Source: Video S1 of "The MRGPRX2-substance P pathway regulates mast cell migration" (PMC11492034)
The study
The authors grow human mast cells from CD117+ progenitors in donor blood and test how they respond to substance P, a ligand of the receptor MRGPRX2, using degranulation and migration assays, a receptor inhibitor and skin samples.

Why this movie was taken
It is a live-imaging companion to an endpoint chemotaxis assay in a two-chamber plate. Cells were placed in a fibronectin-coated well of a ClearView migration plate, whose membrane has 8 µm pores, and imaged on an Incucyte S3. Single panel, greyscale transmitted light; no fluorescent marker is mentioned for this movie. One image every 20 min for 6 h (19 frames). No clock or scale bar is visible in the frames supplied. The experiment tested several substance P concentrations and a control; which condition, donor and cell maturity this well shows is not stated.

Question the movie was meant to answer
Do the cells change position in the well over 6 h, and if so, where do they go relative to the pores?

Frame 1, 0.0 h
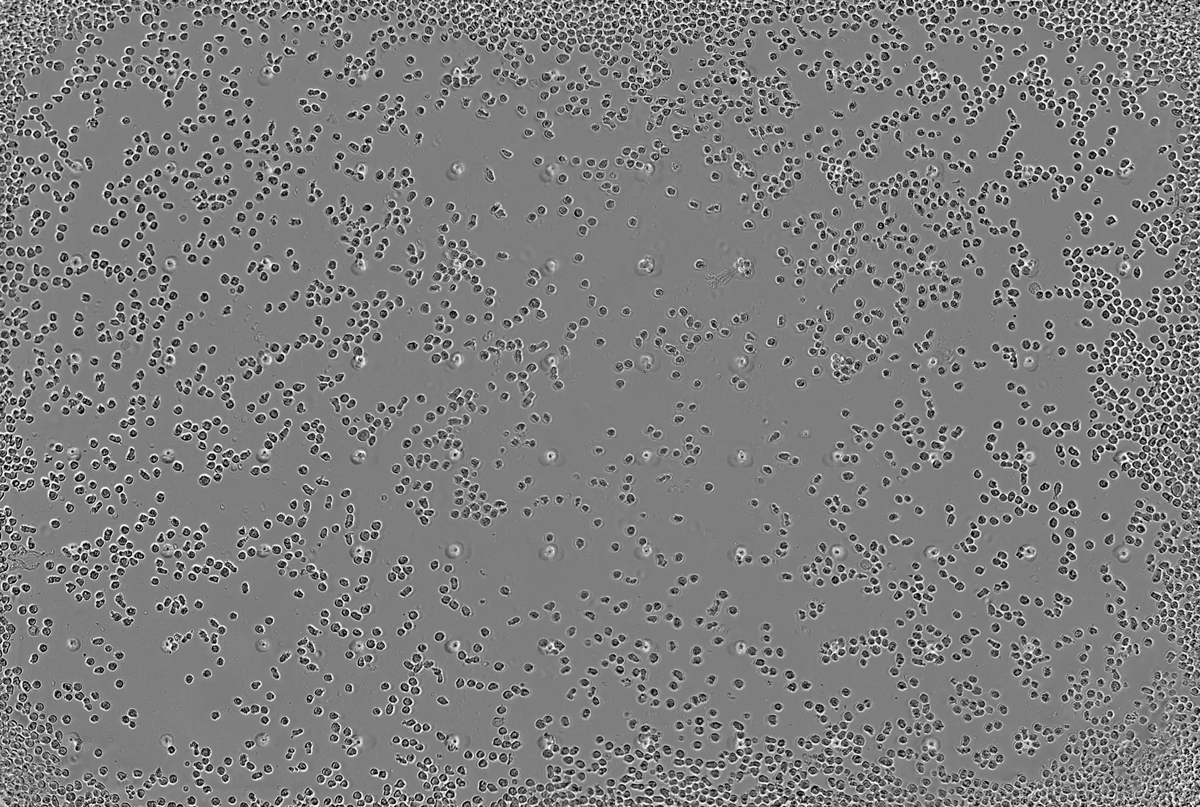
These are human mast cells, granule-packed immune cells grown from blood progenitors, resting on a fibronectin-coated membrane perforated by 8 µm pores. Mast cells can grip fibronectin through integrins, and a migrating cell pushes its front forward with actin while myosin retracts its rear. In this type of plate, attractant normally sits in the reservoir below and diffuses up through the pores, so each pore can act as a small point source. Substance P binds MRGPRX2, a G-protein-coupled receptor known mainly for triggering calcium signalling and degranulation; the experiment asks whether it also guides movement. Whether this well contains substance P is not stated.

At the start, the cells look settled but mostly unpolarised: most are compact and round, with a minority elongated or irregular, perhaps already adhering or crawling. They are scattered singly or in short chains and crowd together at the well margin, which probably reflects how they settled after seeding rather than attraction. The pores form a regular lattice of bright-centred rings. Many stand in open membrane, especially mid-well, but cells already cluster around several others. Those clusters could be chance, settling or early recruitment, so one frame cannot show direction; any later gathering at pores must be judged against this uneven baseline.

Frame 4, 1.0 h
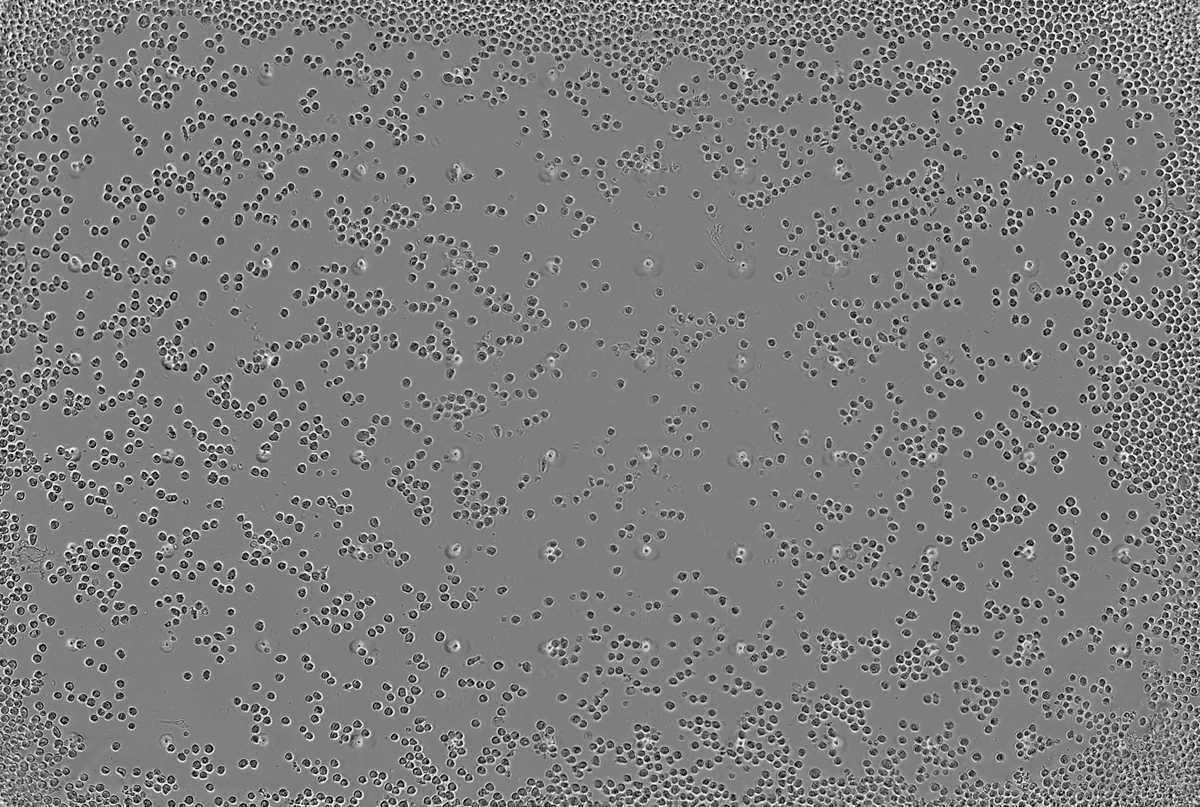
Over the first hour the mast cells shuffle and gather locally but do not converge on the pores. They also round up: the elongated and irregular cells seen at the start become scarce, mostly within the first 20 min, leaving nearly uniform compact cells. Loss of a front and rear suggests that few are crawling persistently, perhaps because protrusion weakened or grip on fibronectin stayed loose. It could equally be adjustment after seeding and warming.

Singles join neighbours in tighter chains and islands, but most displacements are short: about two thirds of the lone cells stay within a third of a cell width between frames. The moves share no common direction, so cell-cell sticking with weak local motility or jostling explains them better than a drift across the well. Pore occupancy changes both ways: some pores gain a few cells, while one in the sparse mid-well loses its companions. On average the pores keep no more cells around them at 1 h than at the start, and barely more than the membrane between them. Directed recruitment is therefore not evident.

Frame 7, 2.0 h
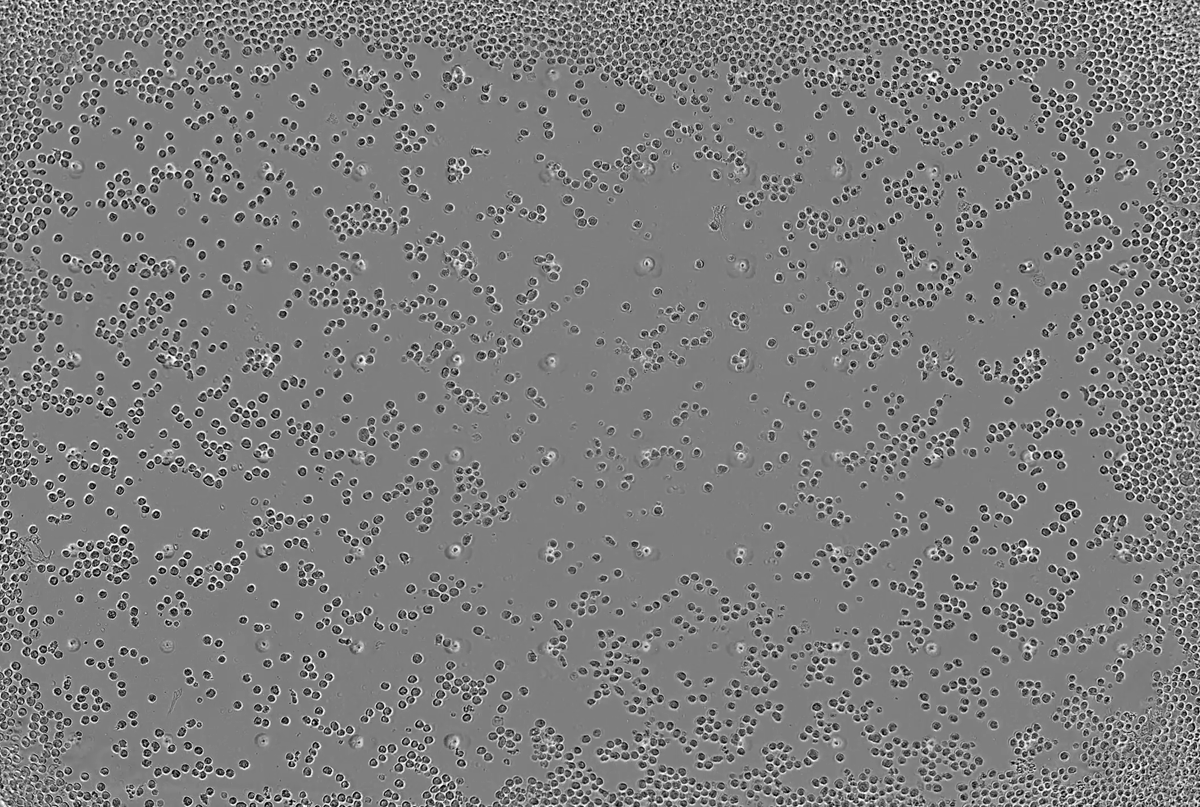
The mast cells keep regrouping, and a few pores now gather company, but the population as a whole still does not move toward them. The clearest gain is at one pore near the crowded side margin, where a handful of cells grows stepwise into a compact cluster of a dozen or so. That is what a local attractant source could produce, but incoming cells sticking to those already there would look the same. Against a shared pull, another cluster close by loosens and leaves its pore more exposed, several mid-well pores stay empty, and the pores together hold no more cells than equal patches of membrane between them.

The packed margin also deepens along one edge, its central stretch gaining about a fifth more cells in the hour. The open membrane does not lose a matching number, so most of these cells probably enter from the well rim beyond the field, perhaps by sliding or spreading out of piled layers. Most cells remain compact, without a persistent front and rear. Groups re-form within 20 min without a shared direction, which suggests weak, reversible contacts and loose anchorage to fibronectin, though active crawling cannot be excluded.

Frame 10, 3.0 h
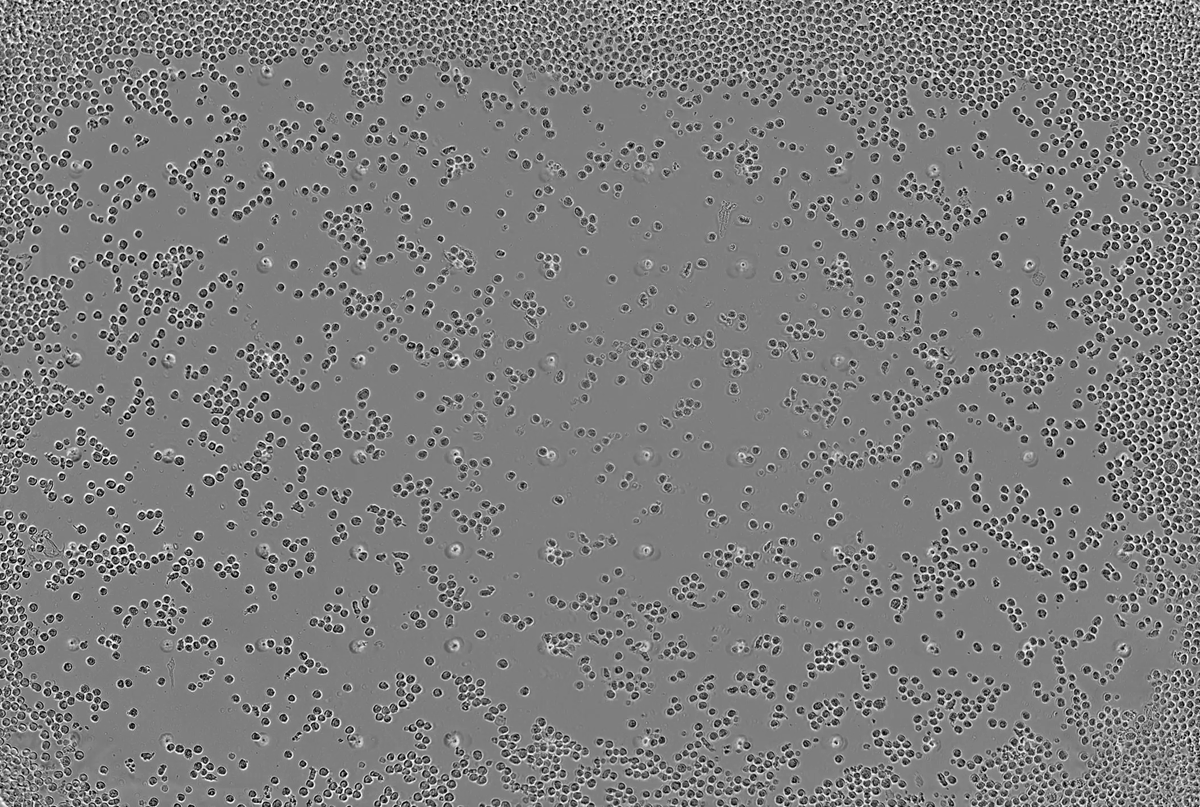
The mast cells now accumulate around selected pores, but recruitment is still patchy rather than shared across the membrane. In the sparse mid-well, one pore gains a cluster, and another that was nearly bare acquires neighbours mostly within the last 20 min. A pore nearer the side margin gathers a small rosette that lasts between frames. The cluster noted earlier beside that margin persists, though it ends less compact and joined to a chain of neighbours. Such persistence fits local attraction or adhesion better than brief collisions, but cell–cell sticking could still explain it. Other pores argue against a uniform pull: one forms a tight rosette and then loosens, another loses its companions, and many stay open.

The dense margin deepens further along the same edge while the pore lattice holds still. Cell numbers over the open membrane again do not fall, so supply from the rim remains the likelier source. Most cells remain compact, but a few elongated ones with a ragged end are back among them, and lone cells move somewhat farther between frames than in the first hour. Both hint that some cells are regaining a front and rear. No pore shows clear passage through the membrane.

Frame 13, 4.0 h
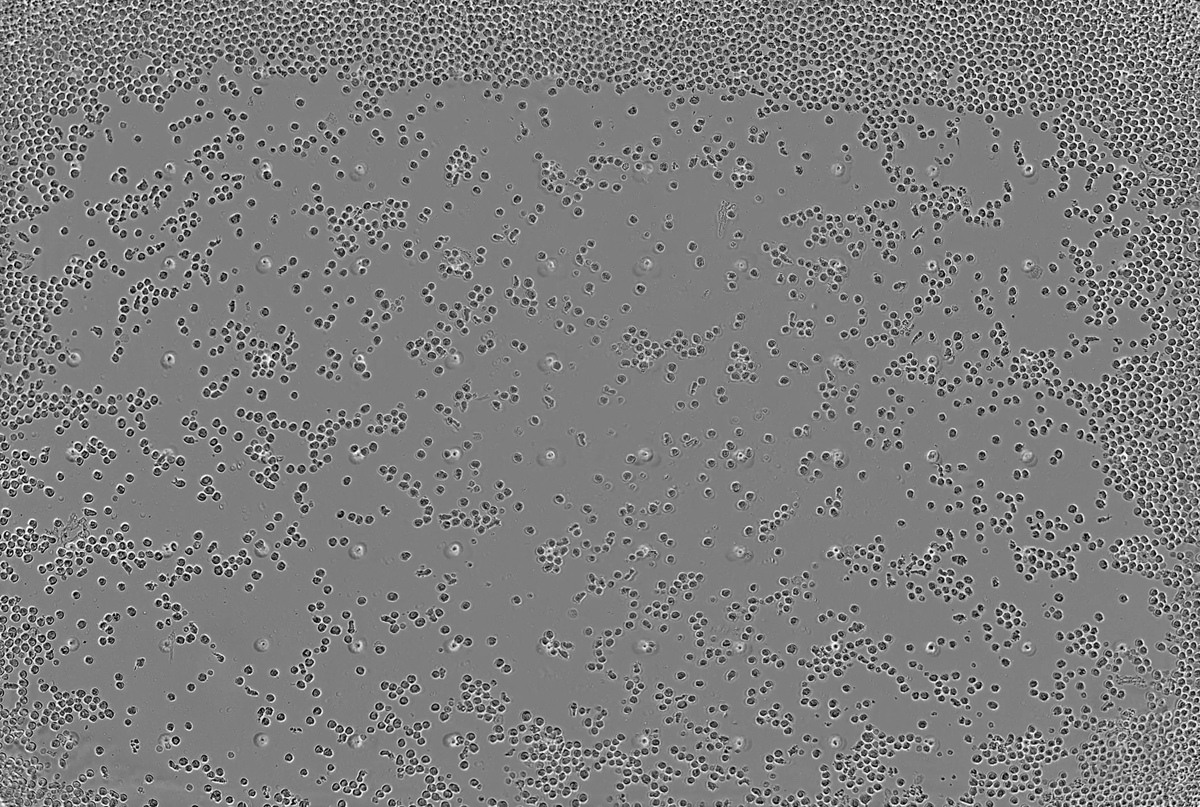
The mast cells become more mobile and keep sorting into small cohesive groups, some of the best-formed of which now sit away from pores. Elongated granular cells, several with a drawn-out or ragged end, are scattered among the compact majority, and fewer than half of the lone cells now stay within a third of a cell width over 20 min. Some cells have therefore probably repolarised and begun to crawl, jostling their rounded neighbours. In mouse mast cells, elongated shape and movement depend on integrin grip, and cells without it stay round and cluster [PMC10232366].

Toward the side margin, a loose group tightens within the last 20 min into a rosette of about a dozen cells on membrane beside a bare pore, and a long chain forms between two pore rows; cell–cell sticking would produce both. Pore retention is real at certain sites: several small rosettes hold their place through most of the hour. A local cue could anchor them, but so could a pore's rim or mutual adhesion. A mid-well pore loses its companions meanwhile.

The deepening margin now covers much of the outermost pore row, whereas the packed band along the opposite edge thins and breaks into separate groups. Crowding is therefore being redistributed rather than growing all round. Passage through the membrane is still not visible.

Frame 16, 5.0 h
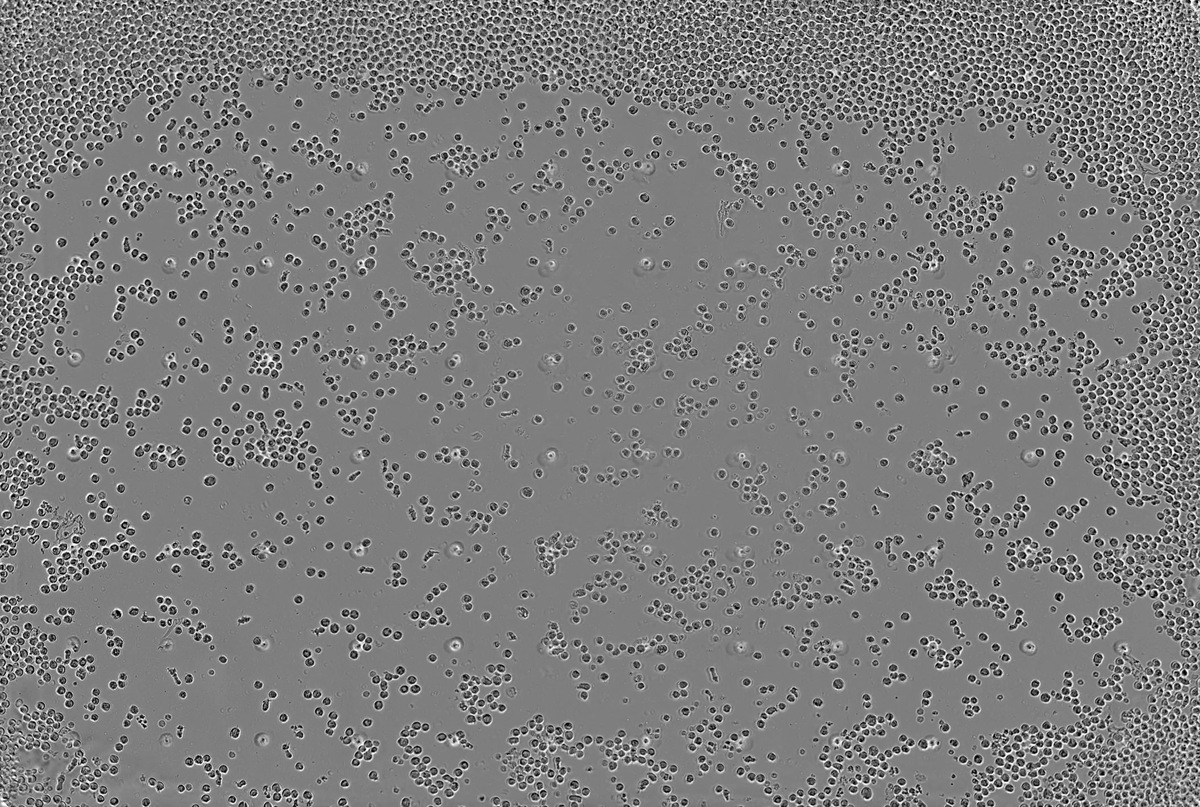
The mast cells now gather at more pores, although the strongest grouping is still not tied to them. Toward the crowded side margin, about a dozen cells form a rosette over a nearly bare pore within the first 20 min, and it lasts to the end of the hour. Another established rosette persists toward the opposite side, and one pore in the row below it gains a broad cluster by the end. These gains fit a local cue or a holding site at the pore. However, a chain lying between pores compacts by about 40 min into a raft of some 30 cells, while pores close by stay empty, and a large pore cluster tightens, then loosens in the last 20 min. Averaged over the membrane, pores hold only about one cell more than the spaces between them, the same small excess as at 0 h.

Elongated cells are now common: their share of lone cells is roughly three to five times that at 1 h. Layouts change widely within 20 min, and only about a third of lone cells stay put, yet the moves share no direction. A crawling minority that pushes through and reshuffles loosely held groups fits this better than a current, though individual paths cannot be followed at this interval. The band along one edge keeps deepening while the opposite one thins further. No passage through pores is visible.

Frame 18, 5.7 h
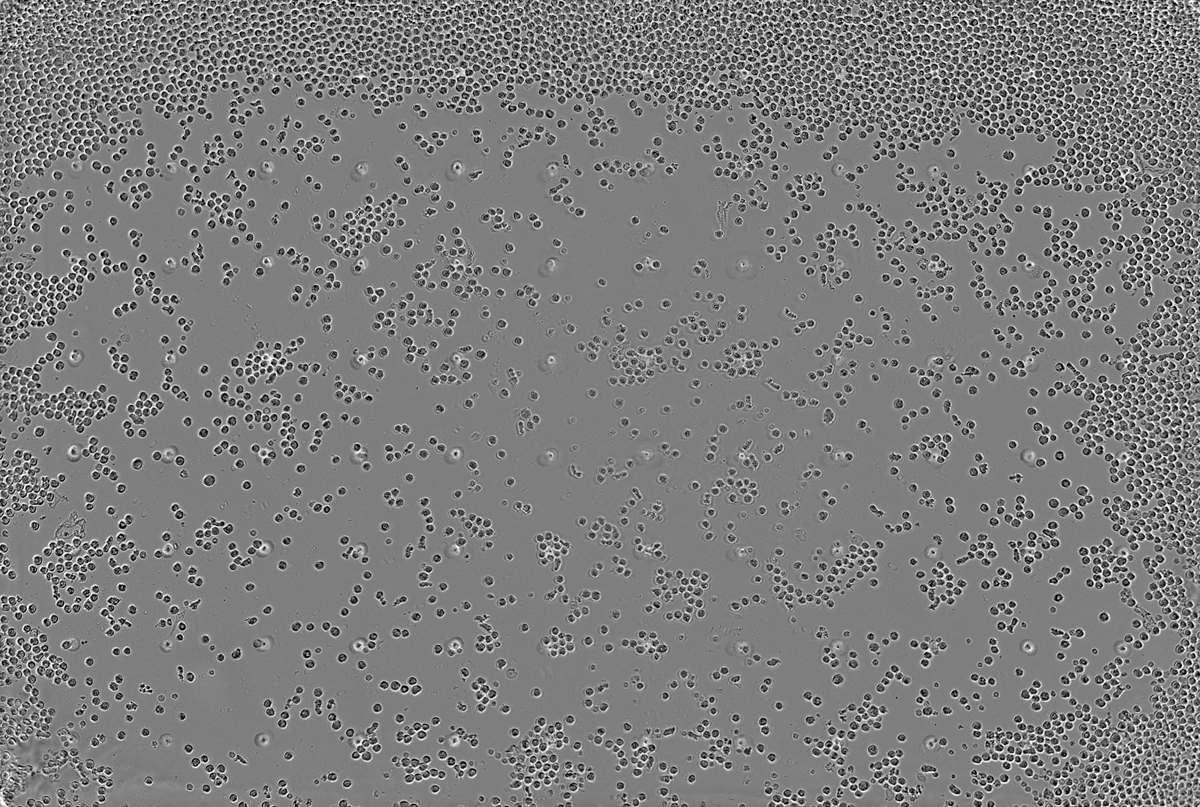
The mast cells stay gathered at several pores but keep exchanging neighbours elsewhere, which suggests that some pores hold groups rather than drawing in the whole population. The established rosette toward one side persists and gains cells, and small rosettes mid-well also hold their pores. The rosette nearer the opposite margin stretches within 20 min, then regroups at the same pore. A lasting local cue would fit this recovery, as would contact with the pore rim.

Adhesion between cells still competes with that reading. The broad cluster in the row below the growing rosette disperses, leaving only a few cells at its pore, while one compact raft between pores lasts throughout. Others tighten away from pores: a dense group sits just below an almost bare one, and a long curved band of cells persists beside another.

The thick band along one edge stays packed over the outermost pores, while the opposite edge has almost lost its continuous band, and many mid-well pores remain open. Most cells are still compact, with elongated ones moving among them. Paler mid-well cells may simply be out of focus, so passage through the membrane remains unproven.

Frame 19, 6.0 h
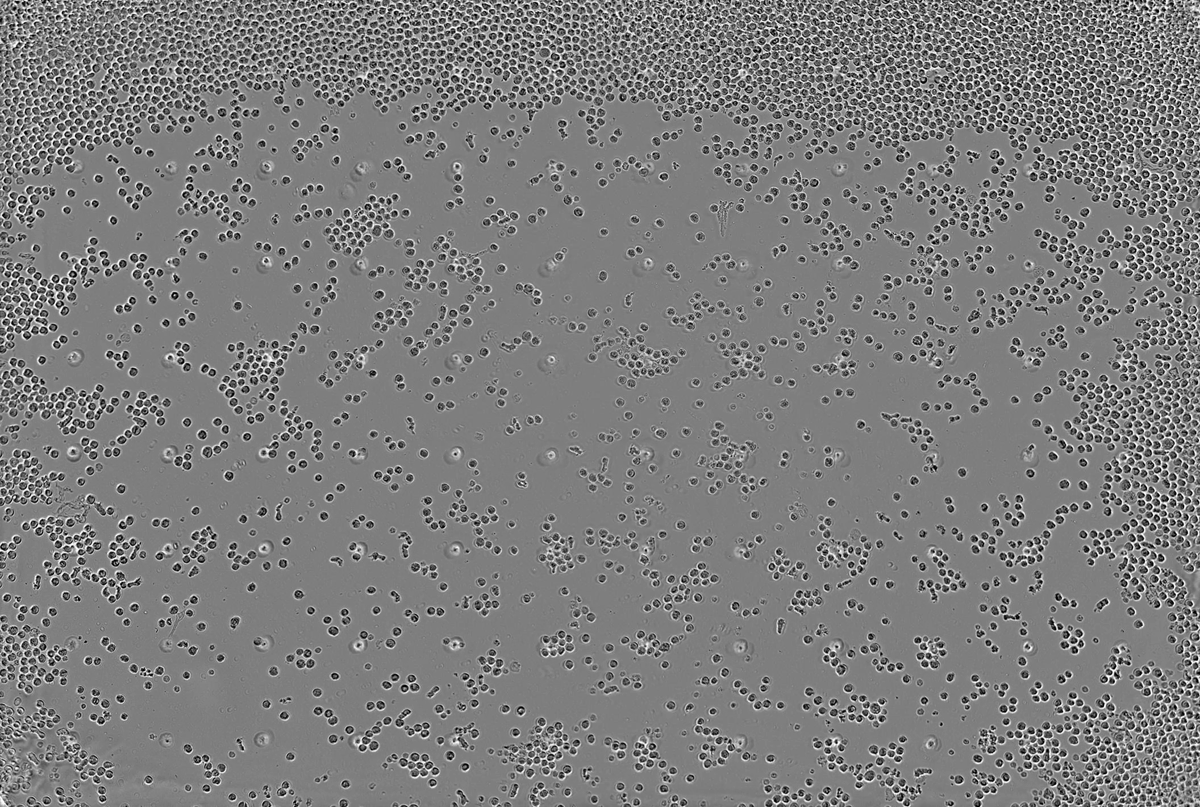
The mast cells end the movie with more groups seated on pores. Two of the groups I used last time as evidence for adhesion away from pores now weaken that reading: the curved band draws in around its neighbouring pore, and the dense group below a bare pore now extends up to it. One pore in the row beneath gains a tight rosette of about a dozen cells, and the established rosette toward the opposite side enlarges. Local attraction, or capture at the rim followed by cell–cell adhesion, could produce this.

The pull is still not uniform: another pore's rosette breaks up within the same 20 min, several pores stay bare, and the raft between pores remains, though looser. Gains and losses nearly cancel, so an average pore has about as many cells around it as at 0 h.

Over 6 h, the cells clearly relocate, and some pores retain or gain groups, but the largest net change is the packed band along one edge, which deepened while the opposite edge thinned. Chemotaxis to substance P would need a matched control, and passage through pores remains unseen.

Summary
Mast cells can grip fibronectin through integrins and crawl, and substance P can signal to them through MRGPRX2. Here loosely held cells reorganised through some mix of motility, cell–cell adhesion and supply from the well rim. At 0 h they were scattered singly and in chains, crowded at the margins and already grouped near some pores. Elongated cells became scarce, mostly within 20 min, and for the first hour most lone cells barely moved between frames. By 2 h the cells had formed tighter islands, and a few pores had gained company. From about 3 h elongated cells reappeared among the compact majority and displacements grew, while small rosettes held certain pores and other groups formed on open membrane. From 5 to 6 h more pores carried clusters, some lasting and others dispersing within 20 min. The packed layer along one edge deepened from the second hour on, covering much of the outermost pore row by 4 h; the opposite edge thinned from about 3 h. The pore lattice stayed fixed, so the cells themselves were displaced. No passage through a pore was seen.

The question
The movie answers partly. The cells clearly change position: comparing 0, 2, 4 and 6 h shows regrouping and a shift of crowding from one edge to the other against fixed pores. Some go to pores or are held there: one pore toward the side margin, with few cells touching it at 0 h, carries a rosette at 2 h that is still there, enlarged, at 6 h, and some sparse mid-well pores gain groups between 2 and 6 h. Other pores lose theirs, so there is no net convergence: within about two and a half cell widths an inner pore has on average 8.5 cells at 0 h and 8.5 at 6 h, against 7.3 and 7.9 for equal patches between pores. Whether substance P guides any of this cannot be judged without the well's condition, a matched control and tracked paths. Transmigration is not shown.

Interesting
1. The mast cells round up early, then a minority elongates again as displacements rise: about two thirds of lone cells stay within a third of a cell width per 20 min in the first hour, but only about a third after 4 h. The moves share no direction, so returning crawling is likelier than a current, though one cannot tell whether integrin grip, warming or a stimulus restores it. In mouse mast cells, those lacking integrin function are round and cluster [PMC10232366]. Integrin blockade and one-minute imaging of labelled cells would test this.

2. The band along one edge gains several times more cells than the opposite edge loses, while the mid-well does not empty, so most probably enter from the rim outside the field. Strand-like debris shifts early, but one piece stays nearly still from 3 to 6 h, which argues against steady strong flow unless it is stuck. A tilted or curved surface remains possible. Inert beads, fixed cells and a rotated plate would separate sliding from crawling.

3. Groups last both on and off pores: some pores keep rosettes for hours while neighbours stay bare, and one raft between pores persists in much the same place from 1 to 6 h. Human mast cells are known to stick to each other through CADM1 [PMC3400039], so mutual adhesion could amplify or imitate recruitment; pores could also differ in attractant leakage or rim contact. Clustering is clear, its cause a guess. Sparse seeding, CADM1 depletion, attractant-free wells, an MRGPRX2 inhibitor and imaging above and below the membrane would distinguish these.

